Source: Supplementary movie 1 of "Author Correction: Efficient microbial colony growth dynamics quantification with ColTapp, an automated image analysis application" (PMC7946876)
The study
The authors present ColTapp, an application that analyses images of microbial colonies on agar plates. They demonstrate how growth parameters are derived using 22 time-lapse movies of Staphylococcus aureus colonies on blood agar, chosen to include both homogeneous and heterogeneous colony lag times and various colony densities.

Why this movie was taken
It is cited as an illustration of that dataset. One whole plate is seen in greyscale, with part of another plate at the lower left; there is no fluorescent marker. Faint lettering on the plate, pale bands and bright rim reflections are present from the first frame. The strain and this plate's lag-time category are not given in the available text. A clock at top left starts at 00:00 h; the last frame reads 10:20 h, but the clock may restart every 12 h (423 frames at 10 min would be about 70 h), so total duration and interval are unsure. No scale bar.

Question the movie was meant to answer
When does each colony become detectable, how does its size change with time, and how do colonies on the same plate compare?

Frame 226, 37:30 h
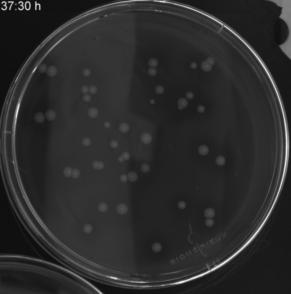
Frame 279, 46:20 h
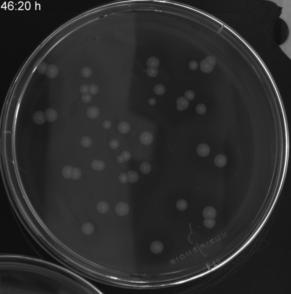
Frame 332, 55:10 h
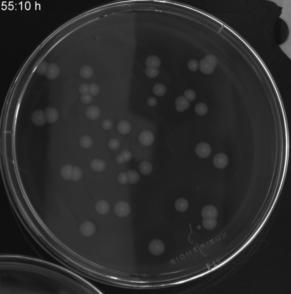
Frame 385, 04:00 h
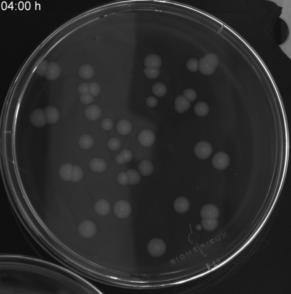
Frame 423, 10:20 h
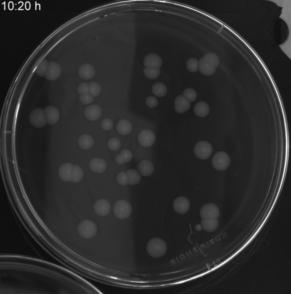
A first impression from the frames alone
One founder becomes visible about 34 h after the first colonies, after a gap of roughly 17 h with no newcomers. Seen: the site is essentially bare at 46:20 h, a speck is clear by 48:10 h, and it stays fixed and enlarges to the end. All other colonies were visible by about 30 h, so this is an isolated event beyond an already broad tail. It arises in agar that neighbours had already darkened. Inference: an extremely long single-cell lag (persister-like founder), a cell shed or carried from the adjacent pair, or a contaminant. Its fixed position and steady enlargement argue against debris or lettering.

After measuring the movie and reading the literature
A very late Staphylococcus colony after antibiotic exposure
On a plate of 44 staphylococcus colonies, which most likely came from cells first exposed to an antibiotic, one colony became visible about 44-46 hours after plating, roughly 15 hours after the next latest; the authors' own companion plot shows a few similarly late colonies, and why this one was late was not tested.

First, what could not be done: no sequencing, replating, uninoculated plates or single-cell images exist here, so why this colony was late is untested. One test also came out partly against the simplest reading: after appearing, the colony expanded at 30 um/h over 4-24 h, against a median of 46 um/h for 35 others measured the same way.

What is seen is solid. One of 44 colonies is very late. Its site was featureless until about 43 h; a speck then emerged (3.3 SD above baseline at 44 h, 23 SD at 50 h) and grew in place to the end. The same detector put the first colony at about 13 h, the median at 18.3 h, the last but one at 29.3 h and this one at 44.0 h. Stricter thresholds give 46-47 h and a gap of 14.7-16.7 h. The reader's "17 h" and "34 h" are slightly long. False spots elsewhere were weak and did not grow, and neither drift nor the brief brightness jump coincides with the event. The agar there had darkened more than at four other points.

The cause is inferred. The plate's median matches the rifampicin-exposed set (17.4 h) rather than the control (9 h), and the paper's Plate 11 also has 44 colonies. The authors imaged for about 70 h so that long-lag bacteria would show. A founder in the far tail is thus the simplest account. Its slow start may reflect used-up agar, a slow strain, or image blur in small radii; by 60-68 h it grew at 40 um/h, fourth fastest of 36 at that hour. A lag of about 35 h is an upper bound.

The authors' second movie pools all plates. Three rifampicin points in the colour of roughly 40-colony plates lie near 42, 46 and 48 h; one resembles this colony in size, but the match is uncertain. No late control points were seen in low-density colours, yet dense control plates do show late points, so lateness in that plot is not unique to rifampicin.

Most simple fits rarely predict such an outlier, 11-12% at best, but one event cannot separate a heavy tail from another class of founder, a contaminant or a transferred cell. The group's 2018 paper already attributes late S. aureus colonies to delayed first division. Left as new is one undiscussed outlier. Published figures and supplements could not be opened. Interest is low.

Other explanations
1. Shorter lag with growth slowed in agar used or altered by the neighbours (15% alone; a likely contributor). For: local darkening; slow expansion after onset; the paper accepts that density can affect appearance time. Against: colonies in tighter clusters all appeared by 30 h; the paper reports only a marginal correlation of appearance time with density in this data set.
2. Contaminant, or a cell moved from the adjacent pair (12%). For: single poorly fitted event; no sequencing. Against: lids kept on and pre-warmed; no plate movement around 30-45 h; 0 late control points seen in low-density colours in movie 2, though the number of such colonies is unknown and dense control plates do show late points. A cell dropped at about 35 h cannot be excluded.
3. Stable slow-growing mutant (7%). For: 4-24 h slope third lowest of 36. Against: later slope 40 um/h and the 60-68 h slope fourth fastest, so it is not clearly slow once past the blur limit.
4. Debris, compression noise, lettering or drift (<1%). Against: checks.

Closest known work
PMC7528005, opened: same data set; broad appearance times after rifampicin, late colonies plotted. Left over: this one isolated event and its gap.
PMC6172231, passages opened: S. aureus small colonies due to delayed first division, a few starting 10-20 h after the first, with the same initial growth rate. Same proposed cause; shorter delays, other stresses; cause shown there, untested here.
PMC8865412, passages opened: S. aureus persisters recovered from host cells have longer, heterogeneous lags; measured in liquid, after oxacillin.
PMC9123444, passages opened: plate-scanning tool, E. coli emerging at 5-8 h; method only.
PMC4869592, not opened: M. tuberculosis colony growth.

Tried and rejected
My first draft said its growth matched the other late colonies; that rested on two colonies and different time windows. The matched measurement on 36 colonies shows slower early expansion, so the claim was withdrawn.
A whole-plate automatic seed search gave many false seeds and was replaced by 44 placed centres. Centre (42,67) gave a false 8.7 h onset; excluded from fits, re-centred in a check. In a check one colony, (123,207), has a faulty starting radius, which spoils its 4-24 h slope. Tail fits depend on assumed shape, so they do not prove a second class. Colour read-out in movie 2 is only good to roughly 40 colonies per plate, and several plates may share it.

